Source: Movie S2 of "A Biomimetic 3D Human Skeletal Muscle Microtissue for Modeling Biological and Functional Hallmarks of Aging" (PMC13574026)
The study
The authors embed primary human skeletal muscle cells from a young (17-year-old) or an aged (68-year-old) male donor in decellularized porcine muscle matrix, held between 3D-printed PCL anchors, and compare the two kinds of construct.

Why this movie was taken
It is a live calcium test of one construct after 14 days of differentiation. Cells carry the calcium reporter GCaMP6 (green, brighter when calcium rises) under the muscle-specific MHCK7 promoter. The construct sits in DPBS without added calcium or magnesium, and acetylcholine (100 mM) is added as the stimulus; the moment of addition is not marked in the frames shown. Single panel, time-lapse fluorescence microscopy; the green band is the construct. No clock or scale bar is visible, and the frame interval is not stated.

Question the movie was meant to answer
Does the calcium signal in the construct change after acetylcholine, and if so when, where and by how much?

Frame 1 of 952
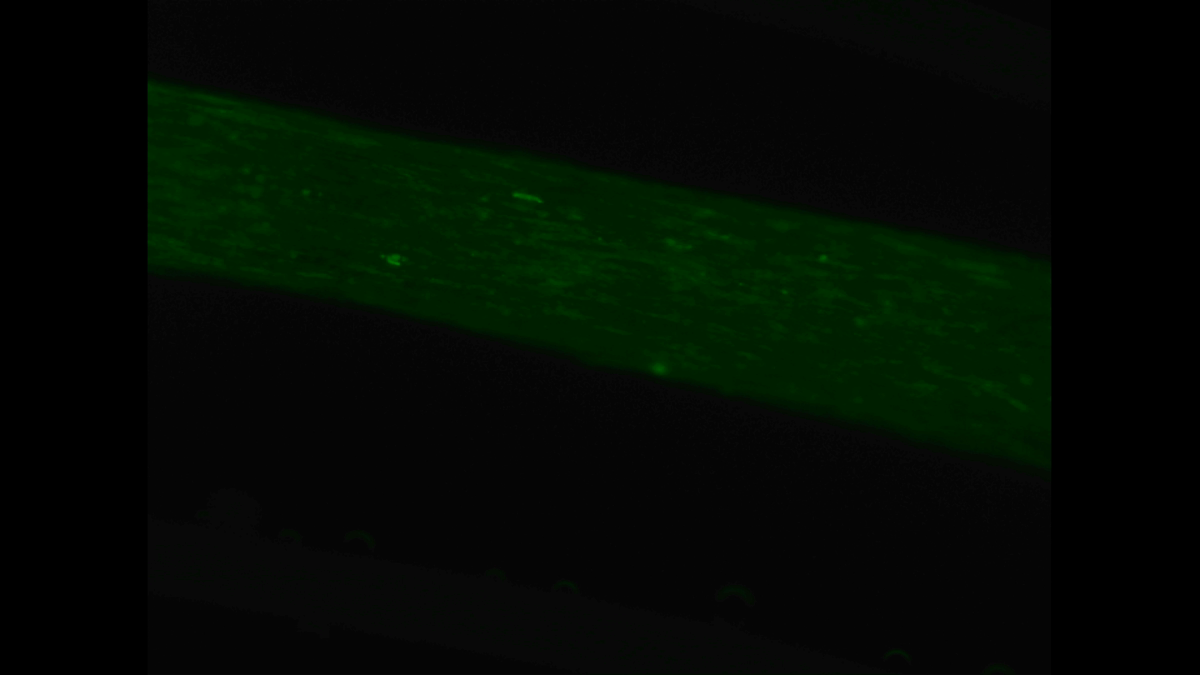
The construct is a strip of human muscle engineered from a donor's myogenic cells, which fuse into multinucleated myotubes inside decellularized muscle matrix and line up along the tension between two anchors. In such myotubes, acetylcholine opens nicotinic receptors, sodium enters and depolarizes the membrane, and the voltage sensor Cav1.1 mechanically opens RyR1 so that the sarcoplasmic reticulum releases calcium. Skeletal muscle can do this without external calcium, so in this bath a rise would draw mainly on internal stores, and sustained refilling from outside would be limited. GCaMP6 under MHCK7 restricts the readout to cells with a muscle programme, and the test is whether acetylcholine raises their calcium. In comparable human myobundles carrying the same reporter, the receptor blocker tubocurarine strongly reduces the acetylcholine response, so it does run through these receptors (PMC4337710).

The tissue now looks quiet: GCaMP6 is dim throughout, with faint slender streaks running along the strip's long axis, as expected of aligned myotubes. Nothing marks the frame as filmed before acetylcholine, so quiet need not mean unstimulated. A short, rod-like cell and a few rounded spots are much brighter; they could be cells with high resting calcium, strong reporter expression, or dying, calcium-overloaded cells, and one frame cannot separate these. Part of the diffuse glow may be matrix autofluorescence or out-of-focus cells. Because GCaMP6 brightness depends on expression as well as calcium, this frame gives a low reference level, not a calcium concentration.

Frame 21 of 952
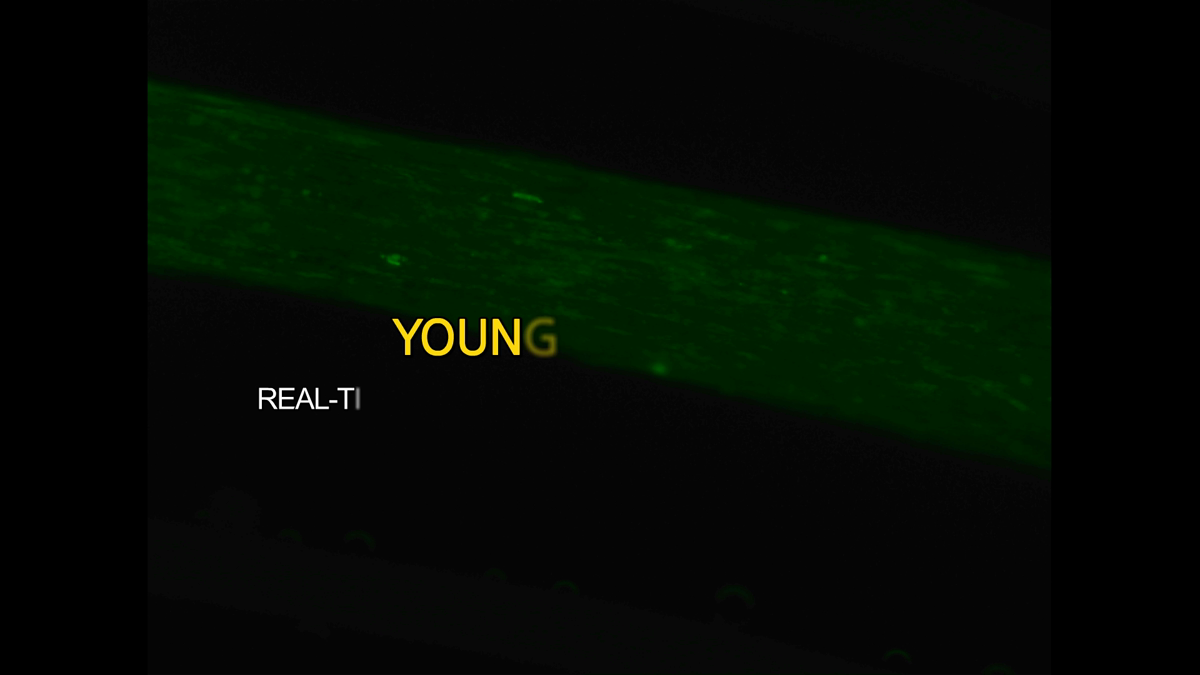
The myotubes stay quiet over this interval: GCaMP6 holds the same dim level along the strip, no streak brightens or fades beyond flicker, and no cell shortens or pulls on its neighbours. The cells therefore show no calcium transients, but with no addition marked, this cannot say whether acetylcholine is still to come. The rod-like cell and the rounded bright cells also hold steady, which argues against brief firing and fits stable high reporter expression or lastingly raised calcium, though an interval this short cannot decide between them.

A caption now spelling out "YOUNG" identifies this tissue as the 17-year-old donor's, at least for this part of the movie, so the file-order guess that it is the aged construct looks wrong. A second caption, still incomplete, probably will read "real-time"; if so, playback speed would reflect true calcium kinetics, and this quiet stretch would cover only about a second at usual video rates.

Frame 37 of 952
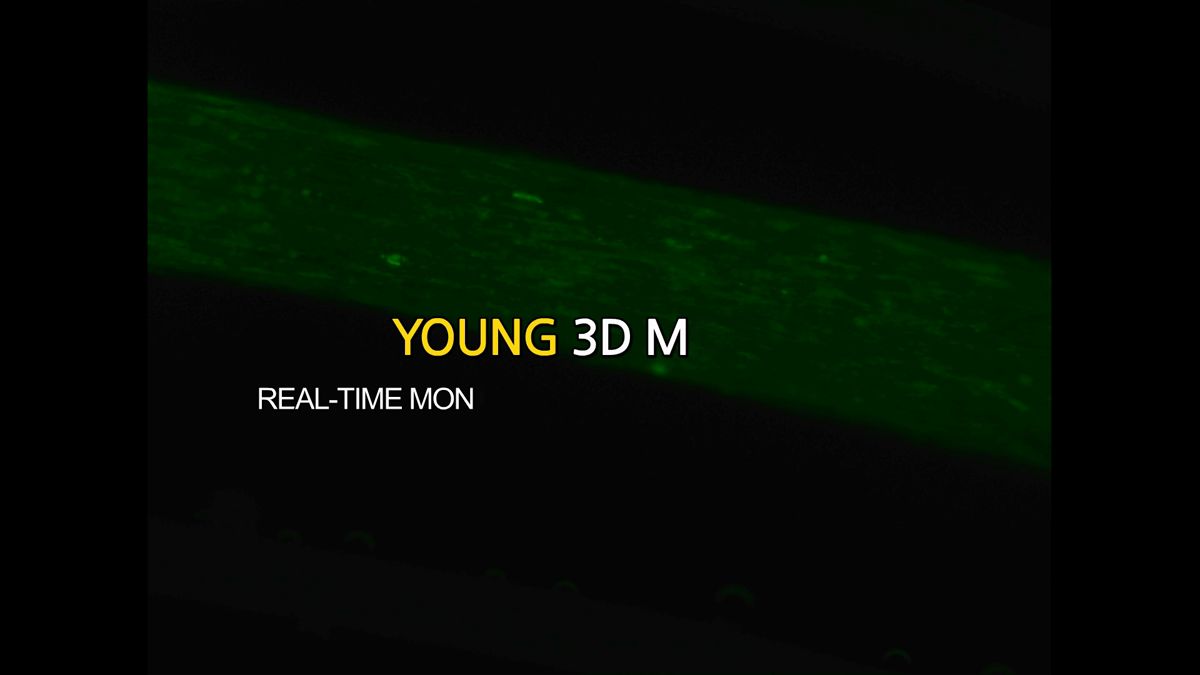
The young myotubes show no calcium response over this interval: GCaMP6 stays at its low level along the whole strip, and neither the aligned streaks nor the rod-like and rounded bright cells change in brightness or position. The sarcoplasmic reticulum is therefore holding its calcium, with RyR1 largely closed and SERCA pumps probably balancing any leak, and no contraction deforms the tissue. The fine flicker along the streaks renews itself from frame to frame, so this is running footage behind the title. The quiet is real but short, and nothing places it before acetylcholine.

The caption now runs to "REAL-TIME MON", probably "monitoring", so it may simply mean live recording; my earlier suggestion that playback matches true calcium kinetics is therefore less secure.

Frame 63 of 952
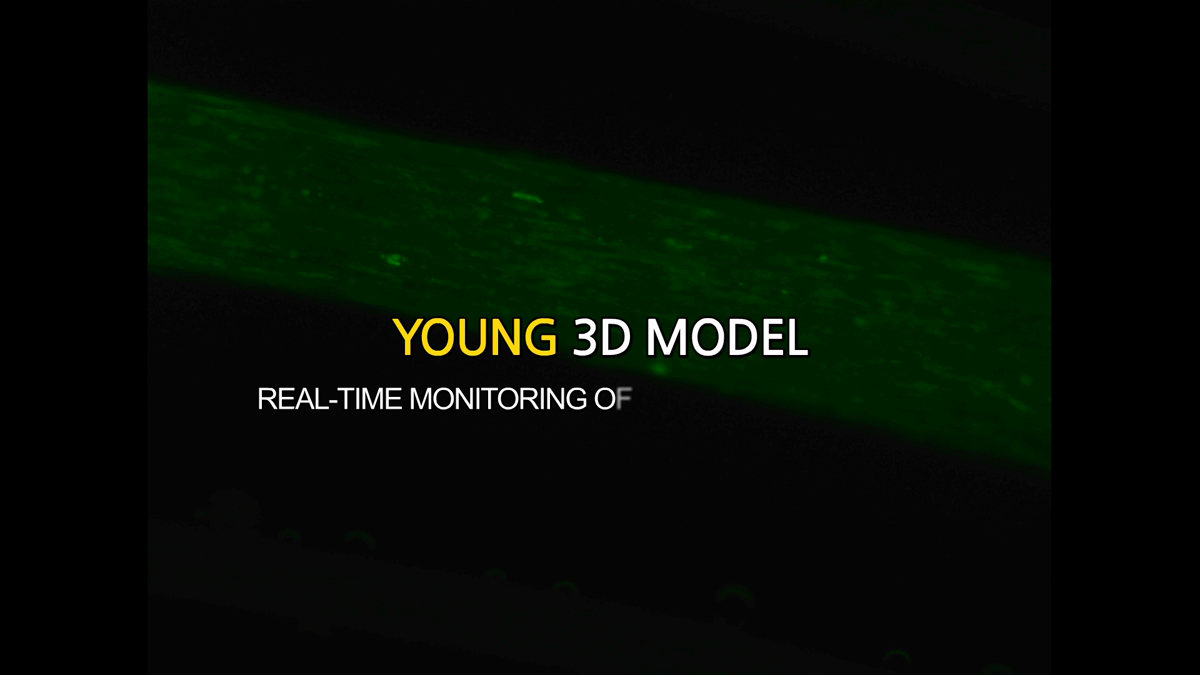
The young myotubes remain quiet: GCaMP6 stays at its earlier dim level along the whole strip, no aligned streak brightens in turn with its neighbours, and the tissue edges do not shift as they would if fibres shortened. The tissue therefore gives no sign of acetylcholine-driven calcium release here, and without a marked addition the drug may be absent or its effect may be over. The rod-like and rounded bright cells also hold their brightness, so they still look like stable high expressers or cells with lastingly raised calcium rather than firing ones.

The title now reads "YOUNG 3D MODEL", which confirms the label for the 17-year-old donor's construct, and the second line reads "REAL-TIME MONITORING OF", confirming that "real-time" describes the recording and does not establish playback speed. The footage behind it is running, so the quiet does count against frequent firing over this short stretch.

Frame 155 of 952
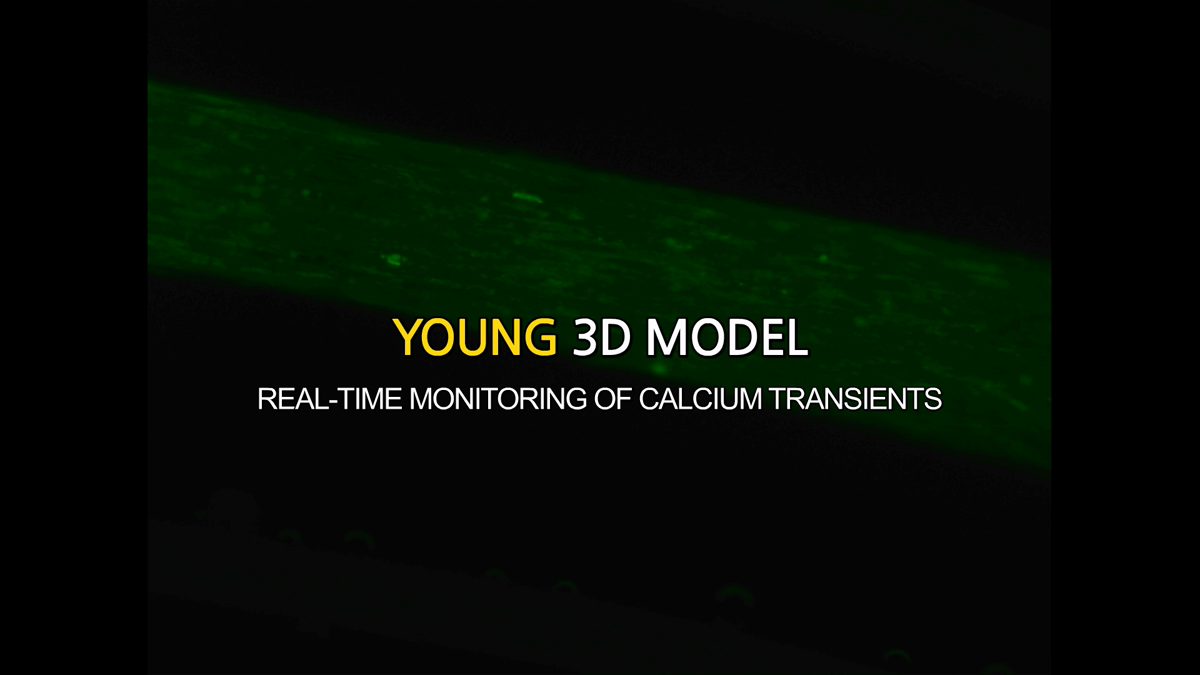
The young myotubes stay almost silent, with one exception: a small cell in the middle of the strip gives a brief calcium transient near frame 123, rising by roughly a seventh over a few frames and fading by about frame 143 while neighbouring tissue stays level. Its size and brevity fit a short release from the sarcoplasmic reticulum followed by SERCA reuptake in a single cell. Otherwise the streaks, the rod-like cell and the rounded bright cells hold, and no fibre shortens enough to shift the strip's edges.

The visible tissue also dims by about one percent over this stretch. That slow loss fits either the last of a calcium decline or reporter bleaching, and it shows that the picture behind the title is moving footage, not a held image. The title is now complete, "Real-time monitoring of calcium transients". A tissue still drifting downward is not an ideal resting baseline, and whether it was filmed before acetylcholine is not marked.

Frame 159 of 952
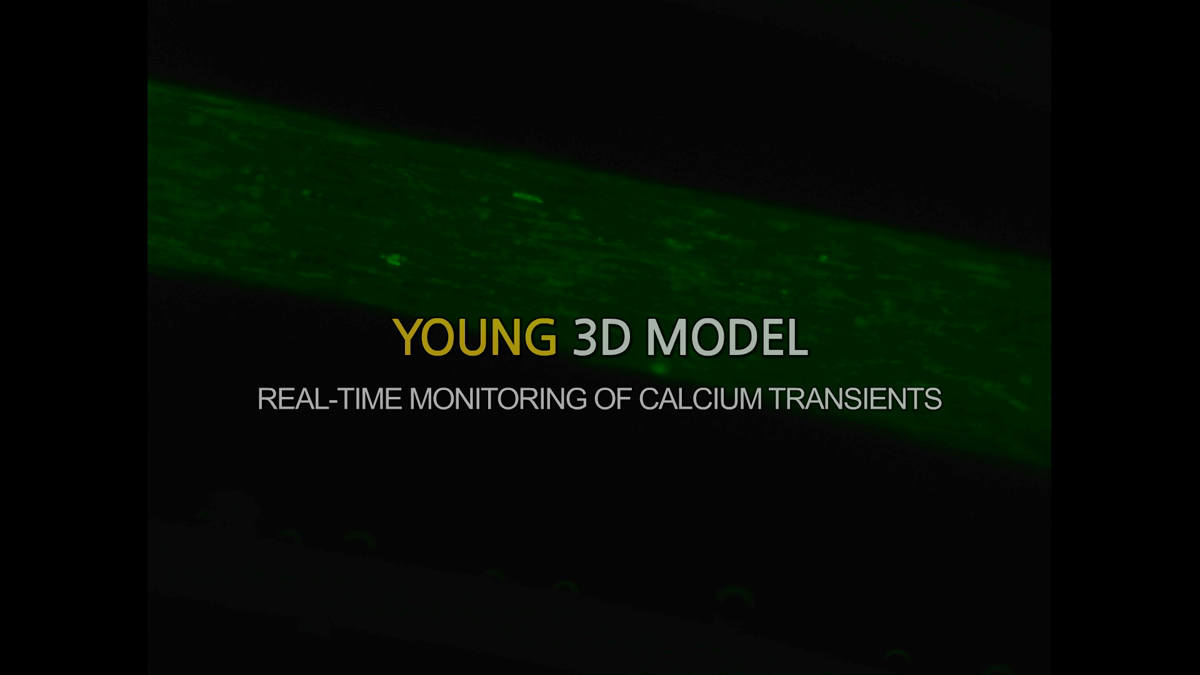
The young myotubes do not respond over these four frames: GCaMP6 stays at its low level along the whole strip, the rod-like and rounded bright cells keep their brightness, and the tissue edges hold their position. The sarcoplasmic reticulum is therefore giving no detectable sign of calcium release at this moment.

Only the title is fading, while the tissue signal beneath it holds, so this frame still belongs to the opening stretch. Because that stretch drifted slowly downward and is not marked as preceding acetylcholine, it cannot serve as a proven pre-drug baseline.

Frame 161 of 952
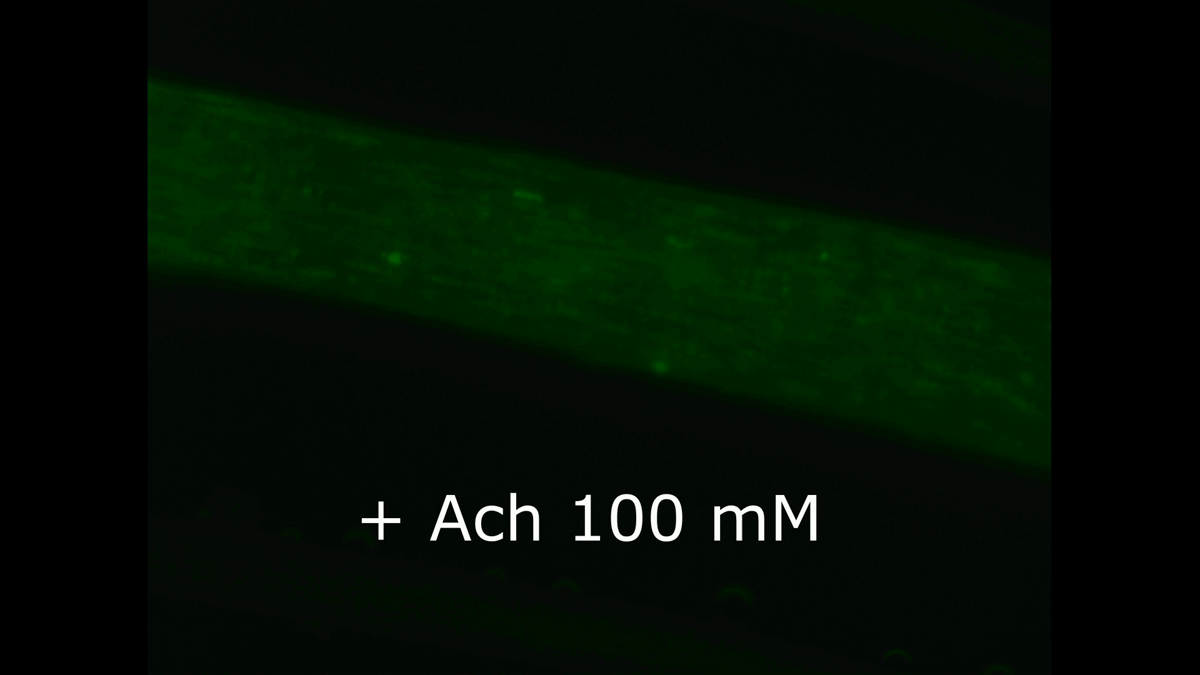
Acetylcholine is now marked as added ("+ Ach 100 mM"), but this first captioned frame does not yet show the young myotubes releasing calcium. The strip is brighter than behind the title by about the same amount as the empty surroundings, so the step belongs to the cut between shots. The tissue is also poorly resolved here: the aligned streaks, the rod-like cell and the rounded bright cells all lose contrast together, as a brief loss of focus would cause, perhaps because liquid was just added. The broad patches in mid-strip may be those blurred cells.

The cut also means that the opening stretch and this shot are not continuous, so the true moment of addition and the level just before it are unknown. At 100 mM, acetylcholine should saturate its receptors and may soon desensitize them, although the figure may describe the stock and not the final bath. A rise from this level while the surroundings stay constant would be the real test.

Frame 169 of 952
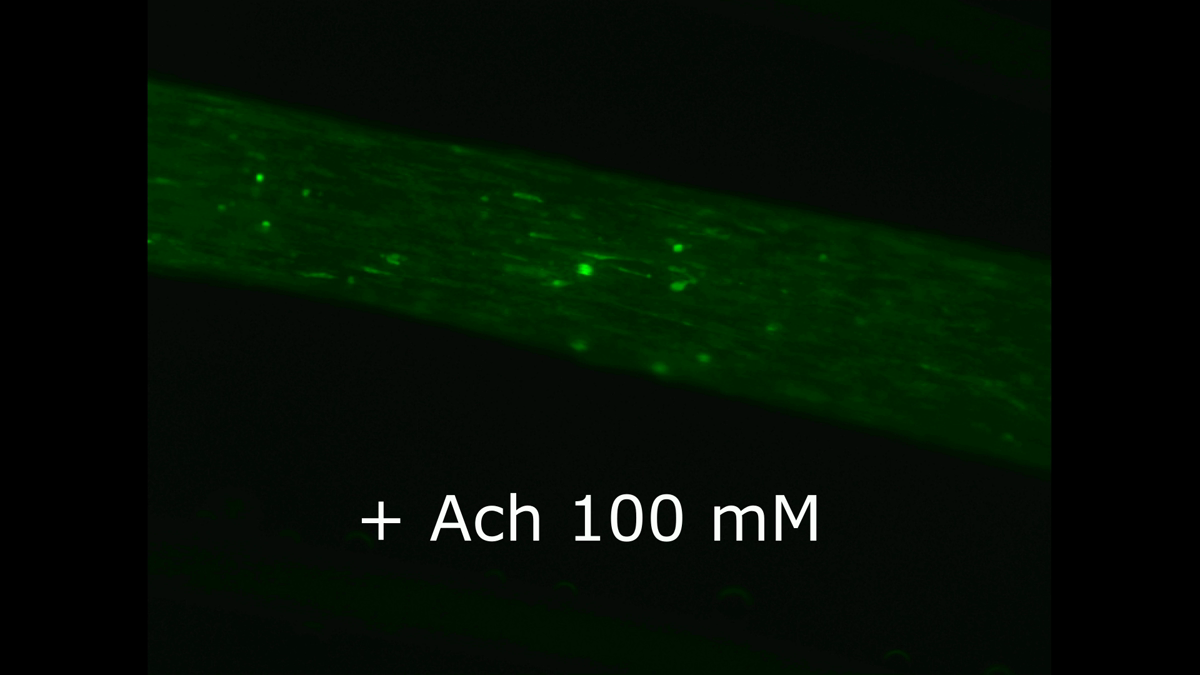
Acetylcholine is now probably driving calcium release in a scattered subset of the young construct's cells. GCaMP6 rises strongly in several rounded cells and thin myotubes that were dim or invisible eight frames earlier, in mid-strip and toward one end alike; the far end stays almost silent. The first cells appear within two frames and the rise is strong by the end. Rounded cells brighten most; they could be unfused myocytes or stressed, calcium-overloaded cells.

Focus recovers over the same frames, so part of the sharpening of the streaks and of the rod-like and other steady bright cells is optical. It cannot explain the response: the responders far outgrow the steady cells, and the strip's mean signal climbs by about a tenth while its surroundings do not brighten. Tissue between the bright cells rises as well, so many dimmer or deeper myotubes probably take part.

The patchiness probably reflects uneven receptor density, maturity of the Cav1.1–RyR1 coupling or drug arrival. The strip shifts slightly as a whole while focus settles, with both edges moving together, so no contraction is visible.

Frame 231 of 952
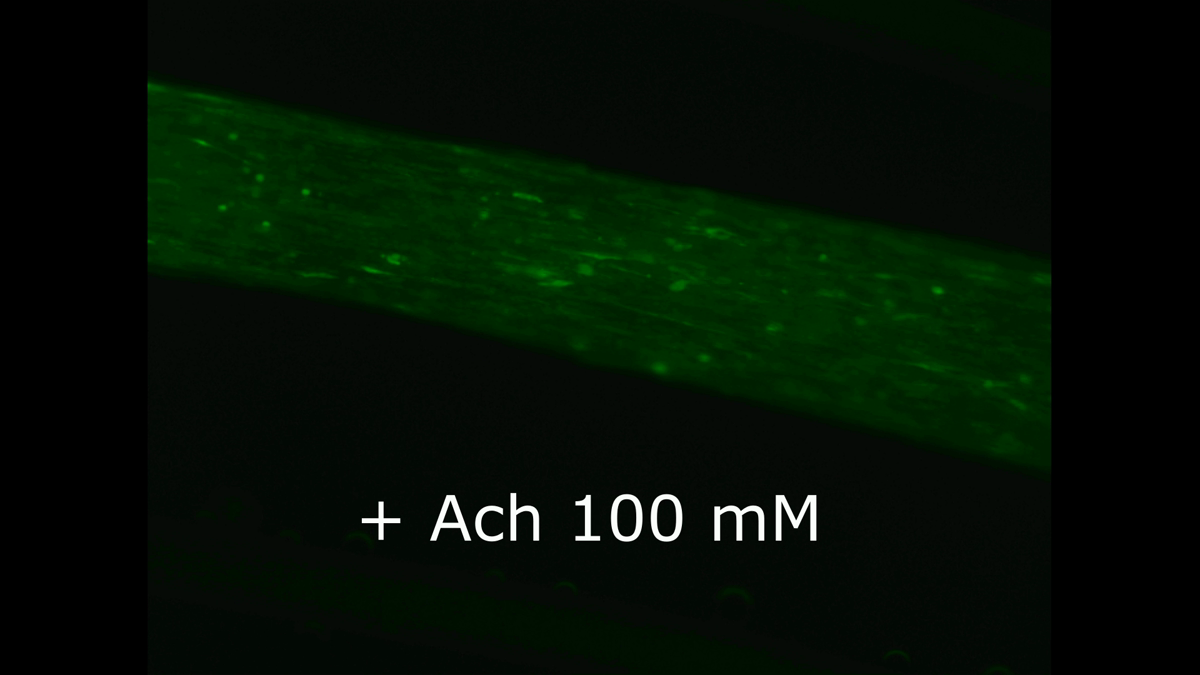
The first responders are now clearing their calcium while the far end takes its turn, so the young construct gives staggered, cell-by-cell transients. The brightest mid-strip rounded cell and a second nearby peak around frames 177–181, then fall to about 40% and 20% of their rise; the elongated patch beside the first peaks at the same time and keeps about half. Cells in mid-strip and at the early end mostly start together, near frame 167. At the far end half of the responders start after about frame 200, and some are still rising now.

The whole strip takes part too: after the surroundings are subtracted, its signal peaks near frame 201, about a fifth above the first captioned frame. Tissue between the bright cells also rises, by about a sixth, and by the end of the interval it is falling everywhere except at the far end. Opposite changes in different places make a focus shift or bleaching an unlikely sole explanation.

The falls probably reflect SERCA reuptake and export into the calcium-free bath as receptors desensitize; the one-way delay may reflect drug spreading along the strip. This recovery weakens my suggestion that those rounded cells were dying from calcium overload. The rod-like cell barely changes, and the strip shows no clear contraction.

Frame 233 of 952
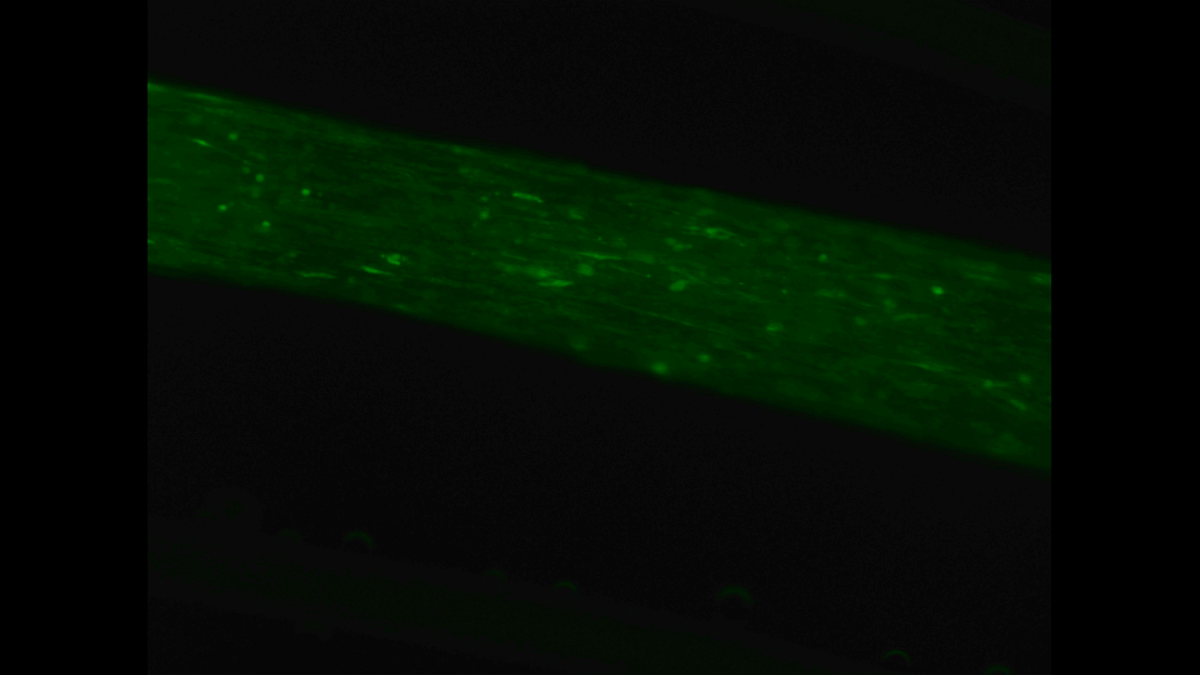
The young myotubes hold the state they had just reached: some cells still carry raised calcium, while the first responders stay at their reduced level. Over these two frames the mid-strip rounded cells, the elongated patch and the thin streaks keep their GCaMP6 brightness relative to one another. No new cell fires, and the strip's edges do not move. That steadiness shows only that calcium release and clearance, probably by SERCA and export, change little over so short a step.

The "+ Ach 100 mM" caption has disappeared, but nothing suggests washout, so acetylcholine is probably still in the bath and its receptors may be desensitizing. The tint of the empty surroundings changes as the caption goes, while the tissue holds, so this step cannot be read as calcium. The strip-wide rise seen while the caption was up is not affected, because the surroundings stayed level throughout that shot.

